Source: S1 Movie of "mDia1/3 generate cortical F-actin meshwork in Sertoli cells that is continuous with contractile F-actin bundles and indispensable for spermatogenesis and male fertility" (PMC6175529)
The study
The authors ask what the actin-nucleating formins mDia1 and mDia3 do in Sertoli cells, the somatic support cells of the mouse seminiferous tubule, using knockout mice, superresolution microscopy and live imaging of cultured cells.

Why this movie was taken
It is the wild-type reference for live F-actin imaging. A primary Sertoli cell from an adult wild-type mouse, with no inhibitor, expresses LifeAct-EGFP, a probe that labels F-actin. It was filmed at 37°C by spinning disk superresolution microscopy (about 120 nm resolution in xy), in an area near the cell periphery, one image every 2 s. In fixed cells the paper describes two kinds of F-actin: thick bundles and a fine cortical meshwork between them. Single panel; the grey scale appears inverted, so darker means more LifeAct signal. The file opens with a title card; the clock at top left, apparently min:s, reads 03:00 in the last frame. No scale bar is visible in the frames supplied.

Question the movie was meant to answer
How do the F-actin structures in a living wild-type Sertoli cell behave over time?

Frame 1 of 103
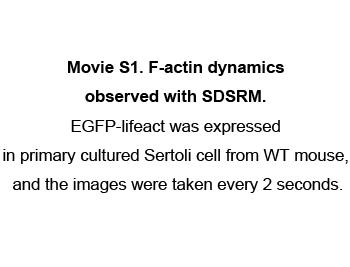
The Sertoli cell is the somatic support cell of the seminiferous tubule, and it relies on F-actin to hold and shape the germ cells around it. In the testis, other work shows its cortical actin bundled beside cell-cell junctions, at the blood-testis barrier and around the heads of elongating spermatids, where filaments must be stable enough to bear load yet remodel as germ cells move and are released. Formins such as mDia1 and mDia3 nucleate unbranched filaments and stay on the growing barbed ends, while Arp2/3 makes branched networks; myosin II and crosslinkers can gather filaments into contractile bundles, and cofilin helps disassemble them.

This wild-type cell keeps both formins and receives no inhibitor, so it should show the normal balance of these activities. LifeAct-EGFP binds filaments reversibly, so it reports where F-actin accumulates, but not directly which nucleator made it. At one image every 2 s, the test is whether the thick bundles and fine meshwork seen in fixed cells are lasting structures, or are continually built, moved and dismantled, and whether one feeds the other.

The cell's state cannot be judged yet: this frame is only the title card, confirming probe, genotype and interval.

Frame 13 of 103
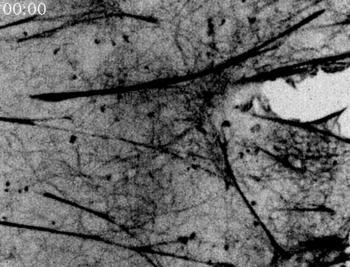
At the start of the recording, the wild-type Sertoli cell holds its F-actin in both forms at once, so the bundles and meshwork described in fixed cells are also present in the living cell. LifeAct marks long, thick bundles, many roughly aligned and some tapering or ending inside the field, as stress fibres do where they meet adhesions, though no adhesion marker confirms this. Between them lies a fine cortical meshwork, uneven in density and thickest beside the largest bundle and in the lobe below the cell-free gap. Thin strands splay from several bundles into this mesh, so the two networks look connected; whether filaments pass between them cannot be read from one time point.

Bundles also line the gap, where the margin curves inward between pointed corners, suggesting an edge under tension, probably from myosin II. The small F-actin puncta could be endocytic patches or short-lived assembly sites. This is the clock's zero, so no movement can be judged yet.

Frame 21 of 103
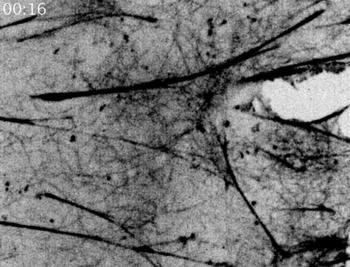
Over these 16 s the wild-type Sertoli cell begins to rearrange its fine cortical meshwork while its thick bundles hold their paths, so the two F-actin forms already differ in lifetime. The mesh keeps most of its pattern but clearly less than the bundles do. A fan of thin strands becomes clearer on the upper side of the largest bundle, while a faint strand arching over the free end of a lower-left bundle fades. This fits ongoing filament assembly and cofilin-type disassembly, probably with some myosin-driven rearrangement; strands moving in and out of the optical plane could contribute.

At that bundle's free end a small F-actin punctum appears by 00:02, separate from the bundle, then grows and comes to abut the tip by about 00:12–00:16. It looks like local assembly, perhaps at an endocytic site or adhesion, rather than growth of the bundle. Above the largest bundle two puncta weaken or vanish while a neighbour persists, so puncta are probably a mixed population. The gap's curved margin barely moves, consistent with balanced tension. Feeding of mesh into bundles is not yet shown.

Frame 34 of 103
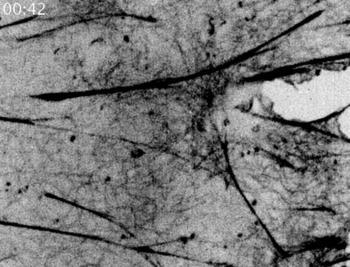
The wild-type Sertoli cell keeps its bundles while fine F-actin around and between them changes more: over 26 s the large bundles hold their paths, but several thin strands do not. The punctum beside the lower-left bundle's tip splits briefly into two, rounds up clear of the bundle by about 00:26, and has nearly faded by 00:42, so it was a focus lasting some 40 s and left the bundle unchanged. The oblique strand joining the thin diagonal bundle in the central mesh weakens to a faint trace by about 00:40, its upper part first.

Assembly can be local and fast. Beside that diagonal bundle, scattered F-actin forms an open ring by about 00:38 and is filling in by 00:42, perhaps an actin coat closing on a vesicle or a burst of cortical nucleation. The small ring near the gap fades by about a third, suggesting net loss of filaments, though a focal shift could contribute.

In the lobe below the gap, one side of a loop of F-actin thickens into a denser, spindle-shaped streak. This suggests mesh can condense, probably through crosslinking or myosin II.

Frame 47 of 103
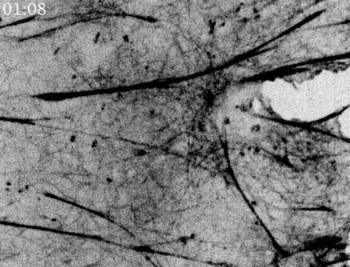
The wild-type Sertoli cell keeps making new F-actin between bundles that hold their paths, and assembly and loss recur at the same sites. From about 00:46 the oblique branch off the diagonal bundle in the central mesh strengthens again along the line where it had faded; by 01:00 its upper part bends over and it borders a small triangular pore in the mesh. It persists to 01:08, so that bundle may be a repeated anchoring or assembly site, with filaments polymerised there or swept together by myosin II.

The ring beside it fills into a dense patch that peaks near 00:46–00:50, then shrinks, while a new punctum appears in the nearby mesh by about 00:56. The ring near the gap regains F-actin, so its earlier fading was reversible rather than terminal. This fits pulses of nucleation and disassembly, perhaps on vesicles, though focus could contribute.

At the gap's pointed corner, the thin end of the bundle weakens from about 00:56, suggesting local disassembly or release. Below the gap, the loop loses its far side, leaving one short, dense streak with ragged sides: mesh there has condensed further but not joined a thick bundle.

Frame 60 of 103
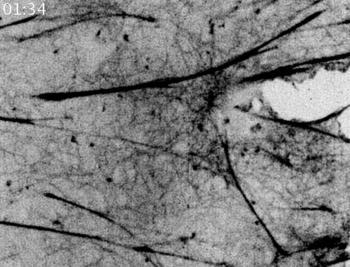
The wild-type Sertoli cell's F-actin keeps cycling around bundles that hold their paths. The oblique branch on the diagonal bundle in the central mesh declines: still visible at 01:20, it is only a faint trace by 01:34. That site has thus lost, regained and again lost F-actin, so it may favour assembly or capture without stabilising what forms there. The dense patch beside it also loses much of its F-actin, but by 01:34 leaves a thin bar lying alongside the bundle. In the mesh near the curved bundle, a focus that had dimmed rebuilds into a compact punctum by about 01:30. Loss in one place and gain in another fits local nucleation balanced by cofilin-type disassembly, though movement through focus is possible.

Below the gap, the spindle-shaped streak loses its ragged side arms and straightens into a narrow, dense line. This supports condensation of mesh into a small bundle, with crosslinking or myosin II the probable cause, although it stays isolated. At the gap's corner, the bundle's thin end remains weak, and no new attachment forms there. Sustained feeding of mesh into thick bundles is still not seen.

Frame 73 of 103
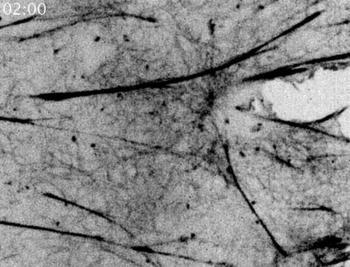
In the lobe below the gap, the wild-type Sertoli cell now loses much of its fine meshwork, and the short bundles within it stand out. LifeAct signal falls faster there than in the rest of the cell, where a slow decline is probably bleaching. The spindle-shaped streak persists. So does a second short line beside it that runs toward the cell's edge: it has been there since the start, hidden in dense mesh, and is now exposed rather than newly drawn out. Selective disassembly of the mesh, with crosslinked filaments spared, would explain this; filaments being swept into the streaks, or a tilt out of focus, are possible too.

Turnover continues elsewhere. The punctum near the curved bundle weakens, and another in the lower central mesh fades after about 01:48 and is nearly gone by 02:00. In its place along the diagonal bundle, the bar left by the old dense patch begins to extend into an arched strand from about 01:54. At the gap's corner, the bundle's thin end loses more F-actin, so its outermost filaments are probably being dismantled or released. The thick bundles still keep their paths.

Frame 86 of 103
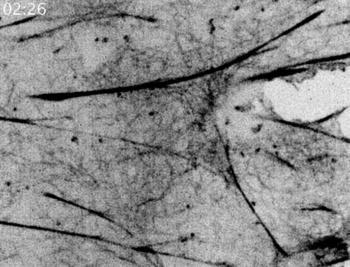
The wild-type Sertoli cell again builds F-actin strands at the thin diagonal bundle in the central mesh, which itself persists. An arched strand, extending from the place where the dense patch dispersed, meets the bundle's underside clearly from about 02:02 and is still there at 02:26, weaker at its far end. Within about six seconds, between 02:20 and 02:26, a longer, wavy strand assembles across the mesh below, forking upward into two limbs. Such speed fits rapid polymerisation, possibly by formins, or filaments gathered by myosin II; LifeAct cannot separate these.

In the lobe below the gap, the second short line keeps its dense part while its faint outer stretch remains thin, and the spindle-shaped streak persists, so both behave as small, fairly lasting bundles in a sparse mesh. The dense swelling on the curved bundle's flank also persists.

Puncta turn over: one at the left of the diagonal bundle is lost by about 02:16, and one above the largest bundle elongates at 02:10 and is two by 02:14, which then move apart, consistent with division, though adjacent assembly is possible. Thick bundles hold their paths, so crosslinking or anchorage probably protects them from disassembly.

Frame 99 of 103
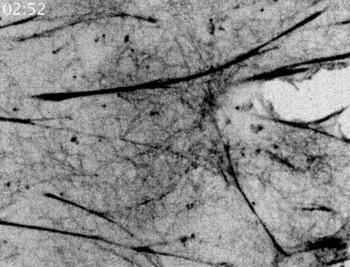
The wild-type Sertoli cell consolidates one of its new fine strands while its thick bundles hold their paths. The wavy strand below the diagonal bundle does not break up: its steeper upper limb is lost by about 02:40, while the other limb remains and the lower part grows denser and begins to extend toward the lower-left bundle, so by 02:52 it reads as one smoother line. Loss of one limb and thickening of the rest would be expected if filaments are crosslinked or pulled straight by myosin II, or if growth continues along the surviving path. In other cells, myosin pulses can turn cortical mesh into stress fibres [PMC7877910], but no myosin is imaged here.

The arched strand beneath the diagonal bundle fades at its far end, so neighbouring strands have different fates. The curved bundle's thin tip weakens while the stretch just below stays dense, and a strand on its flank becomes more distinct and converges on it without a resolved merger. The paired puncta above the largest bundle fade, whereas in the lower mesh a second punctum appears beside an existing one at about 02:34, making a doublet.

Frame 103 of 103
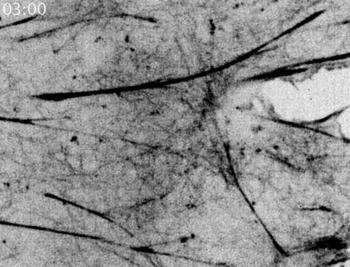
The wild-type Sertoli cell ends the recording as it began, with thick F-actin bundles holding their paths in a more changeable fine meshwork. In these last 8 s, the flank strand beside the curved bundle weakens slightly without merging, so drawing-in of mesh there is not shown. Below the gap, the spindle-shaped streak weakens a little, and the punctum and ring near the gap lose signal, consistent with net disassembly, though a slight focal shift could contribute. The strand across the lower mesh stays dense and continuous toward the lower-left bundle about 35 s after it appeared, so some mesh strands outlast the transient ones; whether it becomes a stable bundle is not seen.

Over three minutes, bundles persist while mesh strands form, shift and vanish around them over tens of seconds to minutes, and the mesh keeps only about half its pattern or less by the end. Crosslinking and anchorage probably slow bundle turnover. This could let the cell keep tension while remodelling its cortex. Which part depends on mDia1 and mDia3 needs comparison with knockout cells; this movie cannot assign it.

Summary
The wild-type Sertoli cell keeps long-lived thick F-actin bundles within a cortical meshwork that it gradually rebuilds. From 00:00 to 03:00 the main bundles hold their paths and the margin around the cell-free gap barely moves, consistent with balanced tension. Anchorage and crosslinking probably slow bundle turnover, although neither is labelled.

Between bundles, individual strands can appear within seconds and last tens of seconds to minutes; the mesh pattern as a whole is about half changed after one to two minutes. An oblique branch at the thin diagonal bundle fades by about 00:40, strengthens again from 00:46, and is a faint trace by 01:34. Beside it a ring of F-actin fills into a dense patch at about 00:38–00:50, then shrinks to a bar, from which an arched strand extends at about 01:54–02:02. A wavy strand assembles at 02:20–02:26, loses one upper limb, then thickens and is still present at 03:00. F-actin puncta appear, split or fade, some lasting much longer than others. In the lobe below the gap the mesh thins out, mostly after 01:12, leaving two short bundles exposed.

These changes fit local nucleation balanced by severing and disassembly, with possible myosin II rearrangement. Slow bleaching accounts for some of the general dimming, and movement through the optical plane for some changes in the finest structures.

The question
The living cell's two F-actin structures behave differently: thick bundles persist for at least three minutes, while the fine meshwork is remodelled over tens of seconds to minutes. The movie answers this clearly at a descriptive level. Compared with itself a minute later, the mesh pattern correlates at about 0.6, and the long straight bundles at about 0.9. Frames 21, 60, 86 and 103 show the same bundles surrounded by changing mesh, frames 47–60 show a strand being lost, and frames 83–86 show one being made.

It answers the mechanism only partly. Strands branch from or converge on bundles, but no lasting incorporation into a thick bundle is resolved. The main bundle cores are at the darkest display level, so gain or loss inside them cannot be read, and a stable path does not exclude subunit exchange; in other cells stress-fibre actin exchanges with a time constant of about 5 min [PMC9639824]. LifeAct cannot identify the nucleator. In other cells mDia1 and Arp2/3 together nucleate most cortical actin [PMC4110400], so roles for mDia1 and mDia3 here need the knockout comparison.

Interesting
1. The cell seems to condense mesh into small bundles. Below the gap a loop of F-actin resolves into a straight, dense streak by about 01:34 that persists as the mesh around it thins, and the strand made at 02:20–02:26 thickens as it loses a limb. In other cells myosin II pulses turn cortical mesh into stress fibres [PMC7877910]. My confidence is moderate for the change and low for the cause; imaging labelled myosin II and formins, with acute inhibition of each, would test it.

2. The gap-corner bundle is remodelled at its thin end while its shaft holds: the end loses about half its contrast between 00:50 and 02:20. It may be a site of anchor release or disassembly. I am fairly confident of the loss, less so of its cause; paxillin or zyxin co-imaging and z-stacks would help.

3. Rings and puncta gain and lose F-actin in pulses. One ring fills into a patch within about 10 s, the ring near the gap fades and recovers by about 01:08, and a punctum beside the lower-left bundle's tip lasts some 40 s. This could be actin assembly on vesicles or endocytic sites. My confidence is low, as focus could mimic some of it. Volumetric imaging with membrane, clathrin and Arp2/3 markers would help.

